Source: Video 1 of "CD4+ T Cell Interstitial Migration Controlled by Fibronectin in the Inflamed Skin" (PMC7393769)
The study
The authors use intravital multiphoton microscopy in the ear skin of living, anaesthetised mice to ask what part fibronectin, a protein of the extracellular matrix, plays in the behaviour of effector T cells in inflamed tissue. Other experiments use a peptide that blocks fibronectin deposition; it is not used here.

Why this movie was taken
To view T cells and fibronectin together in living tissue. Ovalbumin-specific Th1 cells, made in culture and labelled with the dye CMTMR (blue, pseudo-coloured), were transferred into wild-type mice, which were immunized in the ear with ovalbumin in Complete Freund's Adjuvant. On day 3, Alexa Fluor 488-labelled plasma fibronectin (green), which can be built into matrix fibers, was injected intravenously 4 h before imaging. Single panel, inflamed ear dermis; 28 frames about 1 min apart; the printed clock runs from 0:00:00 to 0:26:45 (h:min:s). Scale bar 20 µm.

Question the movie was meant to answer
Where are the Th1 cells relative to the fibronectin over time, and what, if anything, do the cells and the fibers each do?

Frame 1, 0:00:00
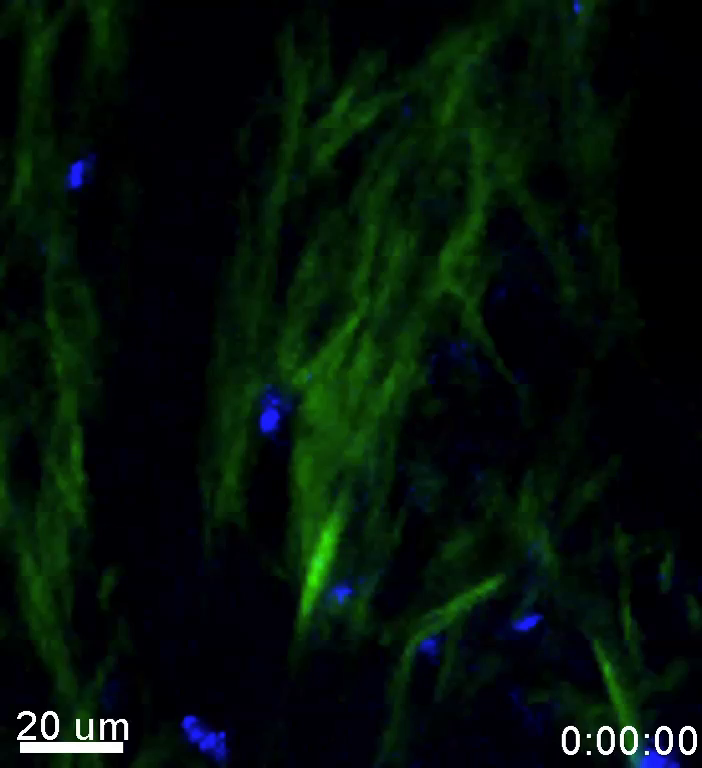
Effector Th1 cells have entered the inflamed dermis, where they must move through extracellular matrix to find cells presenting ovalbumin. Fibronectin normally circulates as a soluble dimer. In other inflamed tissues it leaks from permeable vessels, and cells, mainly fibroblasts, use integrins to stretch and assemble it into fibrils, often along collagen. T cells carry integrins that can bind it, so the matrix could act as a track, an anchor or an obstacle, and the movie can show which of these fits how the cells behave.

Four hours after injection, labelled plasma fibronectin is already in the tissue as strands and broad bundles running mostly along one axis, so it has left the blood and been retained on or built into the matrix. The retention is uneven: one short, thick segment is much brighter than its neighbours, probably because more fibronectin has accumulated there, and dark gaps separate the bundles. The few Th1 cells are scattered singly, several at bundle edges or beside individual strands, including one within a few micrometres of the brightest segment. Some are compact and others elongated or irregular, which suits migrating cells but does not prove movement. Apparent adjacency could also be overlap in depth, so contact and guidance remain open.

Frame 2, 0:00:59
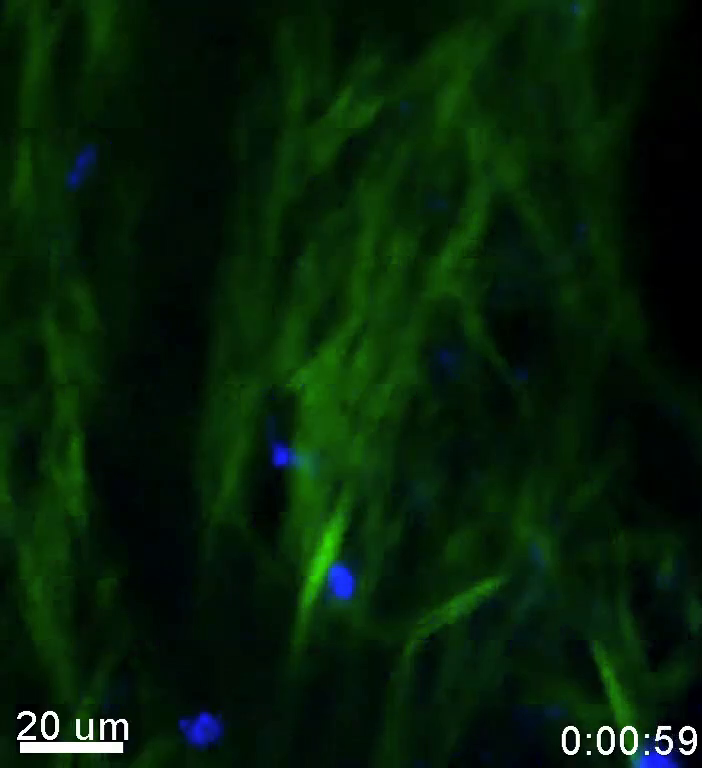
The Th1 cells are remodelling and moving within a minute, while the fibronectin scaffold stays put. One cell beside the large central bundle has shifted about 8 µm along its edge. That is a fast step: regulatory T cells in inflamed skin average about 3 µm/min (PMC8143438), although such averages include pauses. It now reaches a faint process sideways over the bundle, probably an actin-driven protrusion probing the matrix, although whether it touches fibronectin is unresolved.

The cell beside the brightest segment moved only about 2 µm, but changed from a small, irregular profile to a smooth oval abutting the strand. It may have rounded up, or more of its body may have entered the imaged depth. Two cells near the bent strand have vanished from their places. They probably moved out of depth, but the fine texture of the matrix also changes noticeably over this step, so a shift in the imaged depth could contribute to all of these changes.

The main strands keep their shapes and positions, so the cells are moving relative to the matrix rather than being carried with it. One interval cannot separate guidance from chance proximity.

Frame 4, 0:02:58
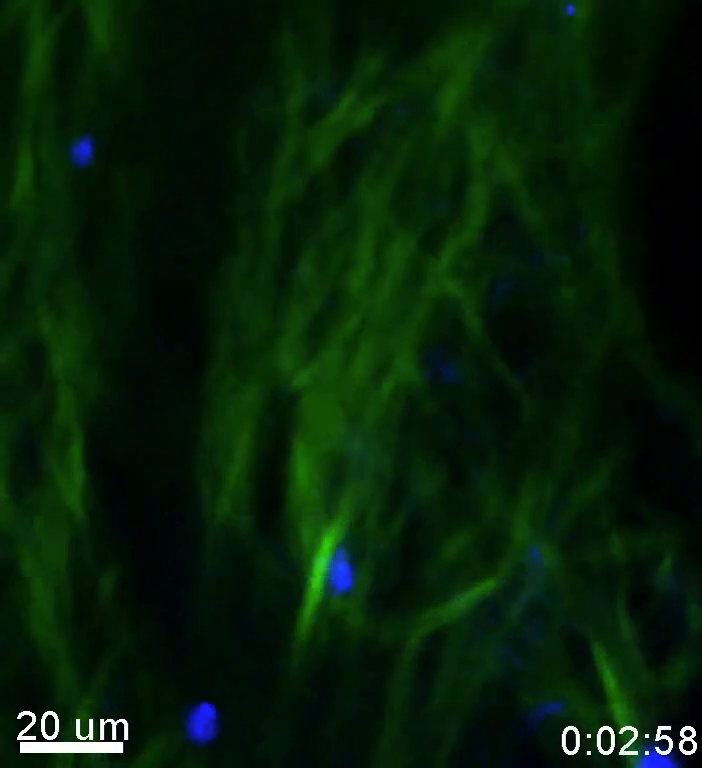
The Th1 cells keep probing, and they are not all following the fibers. The cell at the edge of the central bundle has left the dark gap. A dim patch of its dye appears about 12 µm further into the bundle and then slightly beyond, fading. The sideways process seen earlier was therefore probably its leading edge, and the cell is crossing the strands at a different depth, though its identity is not certain across a one-minute gap.

The cell beside the brightest strand instead lingers. It first extends a process over the strand, then mostly withdraws it and tapers along the strand, while its body advances only about 2 µm. Such repeated reshaping in place would fit integrin-mediated adhesion, but also confinement or local signals. Two other cells become more compact and barely travel.

The scaffold keeps its layout; the bright strand may bow slightly, but small tissue shifts could explain that, so pulling by the cell is unproven.

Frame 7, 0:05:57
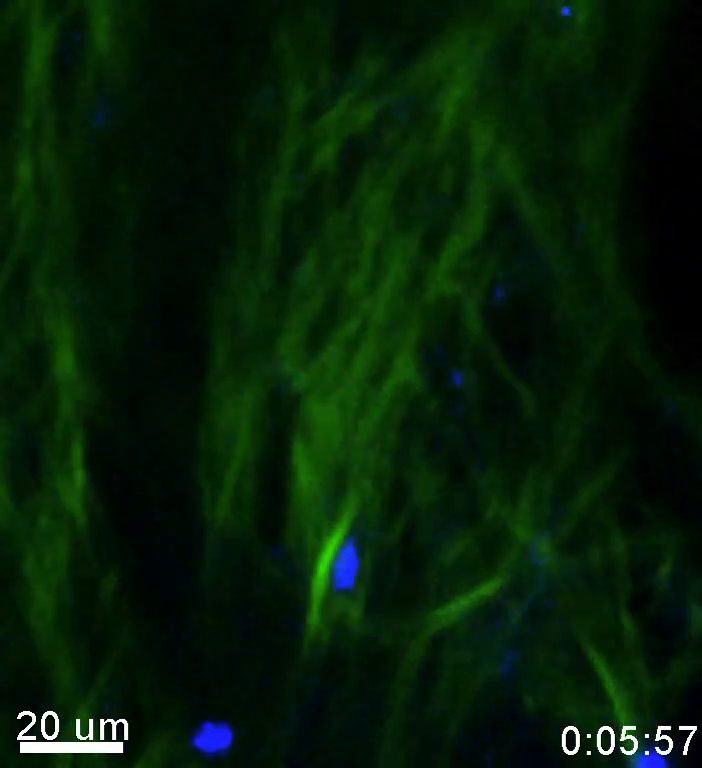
The Th1 cell at the brightest strand is still reshaping in place, and the fiber beside it is now changing too. Over three minutes its body shifts less than 2 µm, not clearly more than the surrounding tissue, while it goes from oval to a wedge tapering along the strand, as a polarising cell might. The strand, nearly straight before, bows by roughly 1 µm into an arc with the cell in its concave side, and the bend persists while nearby bundles keep their shapes. The earlier hint of bowing therefore looks more credible. The cell could be pulling through integrins or pressing outward in a tight space, but a small depth shift exposing another part of a curved fiber could also explain it.

Retention is not general. The cell near the left-hand bundle holds its place for about a minute, then leaves, with only a faint trace about 6 µm away, possibly the same cell going out of depth. Another remodels and drifts about 3 µm where labelled fibronectin is sparse, so shape change does not require a visible strand alongside.

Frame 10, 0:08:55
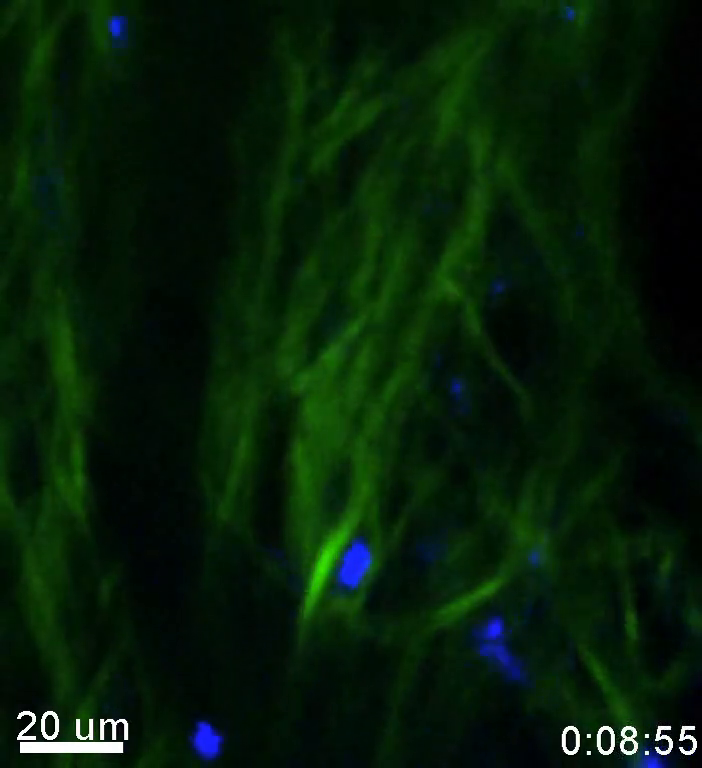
The Th1 cell at the brightest fibronectin strand is still held locally, but its fit against the fiber is loosening. The wedge rounds back into an oval, its long axis tilts roughly parallel to the strand, and it shifts about 2 µm sideways. The strand partly straightens while the cell still abuts it, and only then does a narrow dark gap open between them. That would fit the cell easing its pull or push on an elastic fiber, but the change is well under a micrometre, so a slight depth change may account for some of it.

The left-hand bundle is now a route for cells. A dim, elongated body slips between its strands and advances about 10 µm a minute in line with them. Another cell brightens beside the bundle after fainter traces move the opposite way, possibly the cell that left earlier. Both fit travel guided by aligned fibers, or simply through the gaps they leave.

Elsewhere, a lobed cell about 14 µm long builds up from faint dye beside the other bright strand, probably entering the imaged depth. The cell in the fibronectin-poor area narrows almost in place, so lingering does not require a visible strand either.

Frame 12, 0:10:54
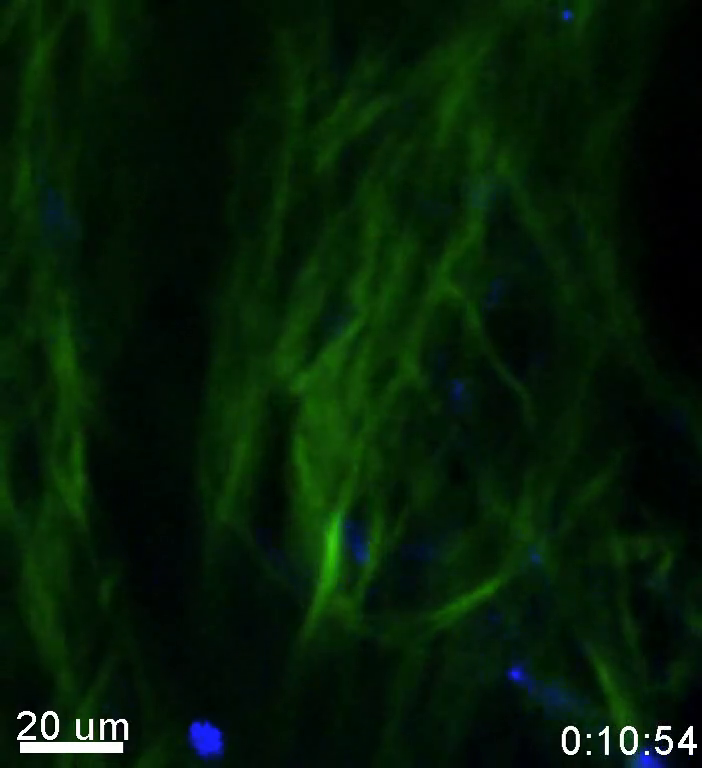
The Th1 cell that has lingered at the brightest fibronectin strand now seems to be letting go. It first pushes a lobed front along and onto the strand's upper end. A minute later only a faint, slender profile remains, about 2 µm further along, between this strand and a thinner neighbour. It fades almost where it was, so it is probably slipping through that gap out of the imaged depth. As its dye fades, the strand swings upright and its middle moves about 2 µm into space the cell had filled. Bundles elsewhere keep their form, so the movement is local to this strand rather than a change of depth across the view. That fits a flexible fiber released from a cell pressing outward, but the upper end moves away, so a late tug is also possible.

The dim cell in the left-hand bundle advances about 6 µm more between the strands, then halts and becomes compact. The lobed cell beside the other bright strand heads away from it at about 4–5 µm/min, its dimmer part ahead, while that strand keeps its place. The fibronectin-poor cell stays put and rounds up. Nearness to bright fibronectin therefore does not fix how long a cell stays.

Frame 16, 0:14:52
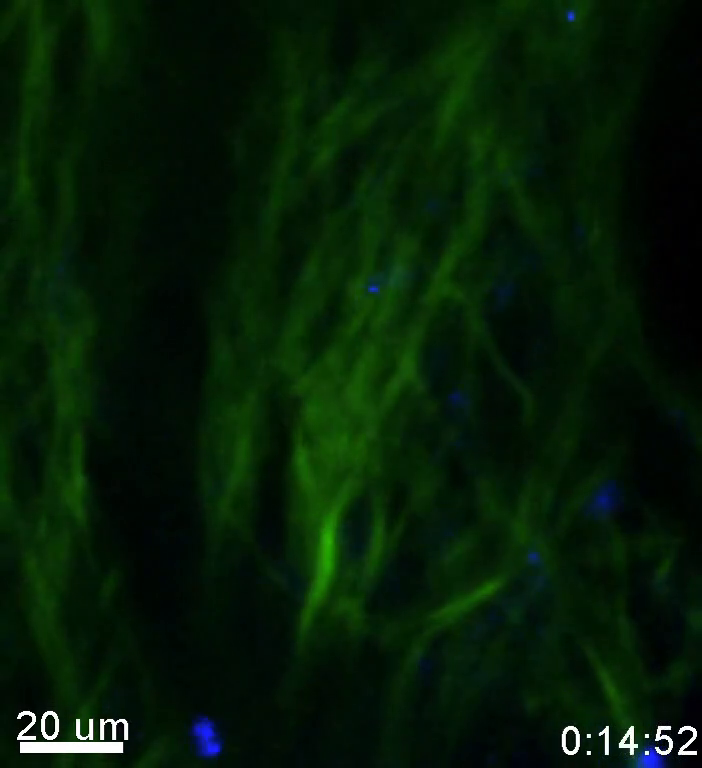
The Th1 cell at the brightest fibronectin strand completes its departure: over two minutes its dye fades to a trace, probably as it leaves the imaged depth. The strand stands upright meanwhile, and by the end curves again around the gap, which stays about 9 µm across between strand centres. Bundles elsewhere change much less, so this swing and return are local. A cell still lodged just out of view, or slow recoil of the matrix, could cause them.

Other cells take different routes. The dim cell in the left-hand bundle ends its halt and moves about 12 µm further between the strands, in line with them, which is the clearest alignment so far. Inside the central bundle, a small bright spot follows diffuse dye for about 10 µm, roughly along the fibers, and the two finally join, so they are probably one cell with a compact rear. The lobed cell speeds up to about 8–10 µm/min, passing another strand on its way out, its brighter part behind, probably a rear uropod. To the right, a newly visible cell travels about 15 µm through sparse fibronectin in two minutes, then stops and becomes compact. The fibronectin-poor cell pinches into two lobes almost in place.

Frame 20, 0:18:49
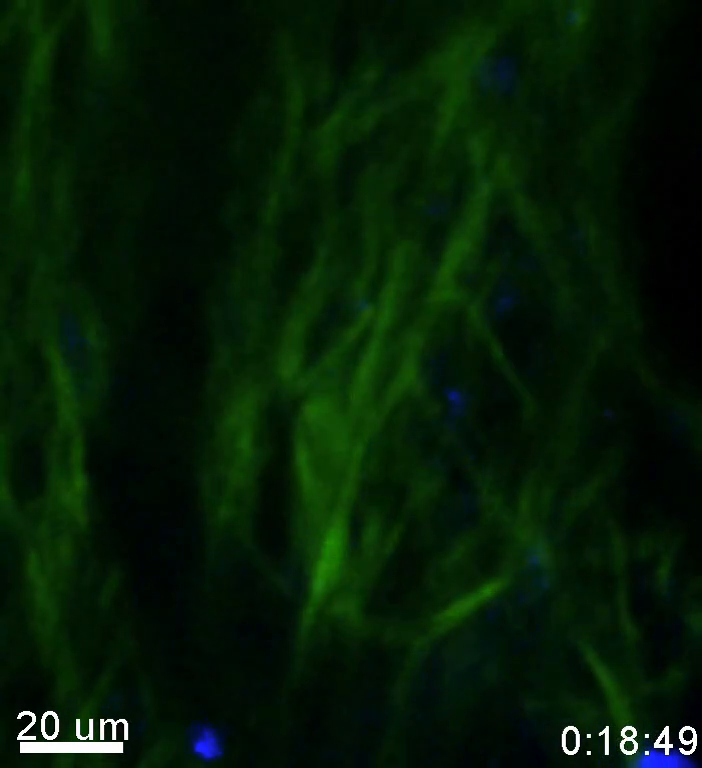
The matrix beside the brightest fibronectin strand is closing up: over about three minutes the pocket beside it narrows, its bordering strands drawing from about 9 to 7 µm apart, while the strand loses its arc, broadens and dims. Elastic recoil after an unseen cell withdrew could do this, and a trace of dye in the pocket is compatible with that. However, strands elsewhere also sharpen or fade gradually, so a slow change in depth is at least as likely here.

The Th1 cells still alternate between waiting and moving. The dim cell in the left-hand bundle takes a step of about 9 µm along the strands, then settles for some three minutes in a narrow space they enclose. In the central bundle, the bright spot closes up with the diffuse dye into one body, which then moves across the fibers at a steep angle and fades. This fits a cell drawing in its rear and crossing the bundle, although two separate objects cannot be excluded. The right-hand cell pauses another minute, jumps about 12 µm through sparse fibronectin trailing a thin process, then disappears. The fibronectin-poor cell reunites its two lobes in place, and another keeps reshaping within a few micrometres beside the central bundle.

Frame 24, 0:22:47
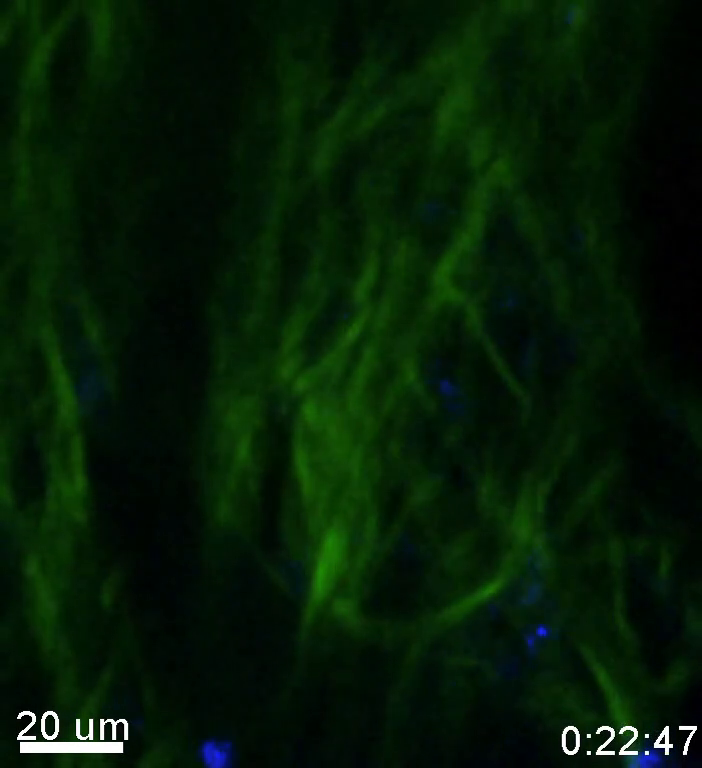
The Th1 cells continue to split between lingering and travelling, and the left-hand bundle still gives the best case for movement along fibronectin. There the dim, elongated cell waits another minute, then resumes its run, shifting roughly 9 µm in small successive steps while staying between the bundle and a thin neighbouring strand. Repeated advances in one direction, always between the same strands, make chance proximity unlikely. The fibers could be guiding it by adhesion or simply bounding an easy path; its faint dye suggests it is partly out of the imaged depth.

The cell beside the central bundle stretches to about 10 µm, then contracts, with a net shift of only about 2 µm, so it is probing without leaving. The fibronectin-poor cell rounds up and moves 2–3 µm only in the last minute. Near the end of the other bright strand, a lobed cell builds up from faint dye, while one near the top fades away.

The matrix keeps its layout. That strand now appears as a continuous arc joining the bundle above as strands elsewhere sharpen or blur, favouring a depth change over cell-driven remodelling.

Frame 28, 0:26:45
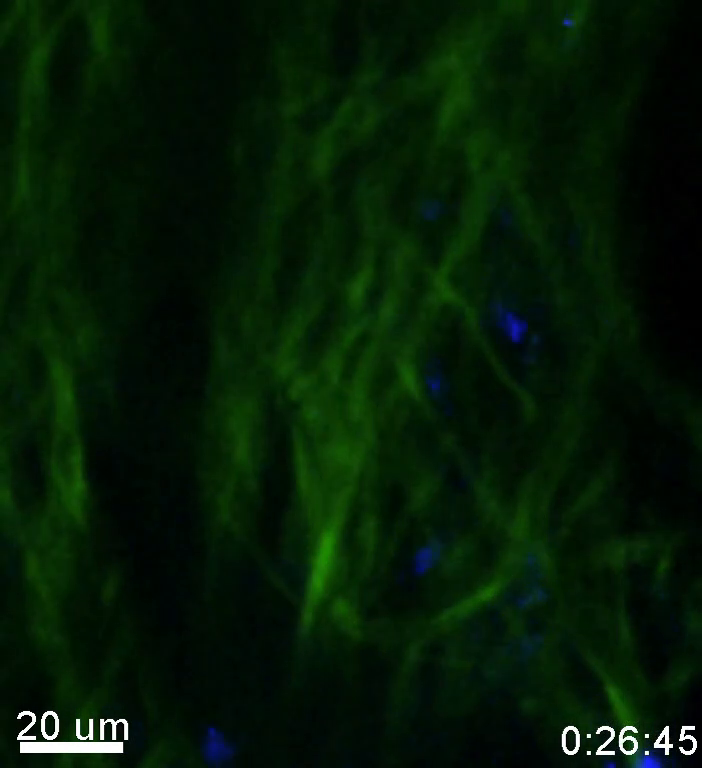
The Th1 cells keep exploring the dermis to the end, with some following fibronectin and others moving without regard to it. The dim cell in the left-hand bundle advances another 5 µm or so between the strands and then fades, ending a run of about 60 µm in one direction. A faint cell in the space between the two bright strands drifts about 4 µm toward the brightest one, then reverses. It moves roughly 7 µm away within a minute, settles as an elongated body and brightens as more of it enters the imaged depth. The brightest strand barely moves throughout.

The cell beside the central bundle creeps 2–3 µm toward a nearby fiber. The lobed cell near the curved strand moves about 10 µm away in a minute and disappears, and the fibronectin-poor cell dims within a few micrometres of its place. Beside the thin straight strand, a cell emerges as a faint streak about 13 µm long, then shifts about 9 µm and becomes compact and bright.

Overall, motile Th1 cells navigate a largely stable fibronectin scaffold, often close to strands but also away from them. Adhesive guidance remains plausible, but this movie cannot separate it from confinement, and it does not establish that the cells remodel the fibers.

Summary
Th1 cells in inflamed dermis search for antigen by crawling through extracellular matrix, and here plasma fibronectin is already retained in that matrix as bundles and strands (0:00:00). The cells alternate between lingering and travelling. One stays beside the brightest strand for about 11 minutes, reshaping repeatedly: it is a smooth oval by 0:00:59 and a wedge by 0:05:57. It then fades in the gap beside the strand at 0:10:54, probably leaving the imaged depth. A dim cell does the opposite: from about 0:06:56 to 0:23:47 it travels some 60 µm almost straight along the left-hand bundle, between its strands, with two halts of a few minutes (average about 3.7 µm/min). Others cover roughly 4–12 µm in a minute, some probably across fibers and some through sparse fibronectin. One cell with little visible fibronectin around it remodels almost in place throughout. The scaffold largely keeps its layout. The brightest strand bows beside its cell, swings upright as the cell fades (0:10:54) and curves back by 0:14:52, a local movement; later changes may be depth. The matrix looks like a stable landscape whose strands some cells follow and others ignore.

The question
Partly answered. Th1 cells are often beside fibronectin strands or in the gaps between them (0:00:00, 0:02:58, 0:10:54, 0:26:45), but also where little is visible. They reshape, pause and migrate; the fibers mostly stay put. Close association is clearest at 0:02:58, and movement along a bundle is well supported by the left-hand cell (0:08:55 to 0:22:47), although it was dim and is one cell. Elsewhere, integrins matter for such movement: T cells follow fibronectin fibers in inflamed pancreas partly through β1 integrins (PMC5990596), and an RGD peptide slows regulatory T cells in inflamed skin (PMC8143438). This movie shows proximity and alignment, not binding. It cannot separate integrin-mediated guidance from confinement, because depth is unresolved, few cells are followed and fibronectin is not blocked. Lasting remodelling of the fibers by the cells is not established.

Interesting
The brightest strand bows beside a Th1 cell (0:05:57), swings upright as the cell fades (0:10:54) and curves back (0:14:52) while other bundles change much less. That it moved locally is fairly certain; that the cell exerted the force is not. Faster three-dimensional imaging with collagen second-harmonic signal, with and without integrin blockade, would separate force from focus.

The fibronectin-poor cell stays within a few micrometres for nearly 27 minutes while changing shape, and a fainter one beside the central bundle also stays within about 10 µm. The retention is fairly certain; its cause is not, and it seems not to depend on nearby fibronectin. It could be antigen recognition, confinement, unlabelled matrix or poor health. Labelled antigen-presenting cells, a calcium reporter, a viability marker and T cells of irrelevant specificity would help distinguish these.

Fibronectin is concentrated on one short segment from the start. This unevenness is clear, though brightness also varies with depth. It could mark local vessel leakage or active fibril assembly. Imaging vessels and fibroblasts, and comparing normal fibronectin with an assembly-defective form, would test this.

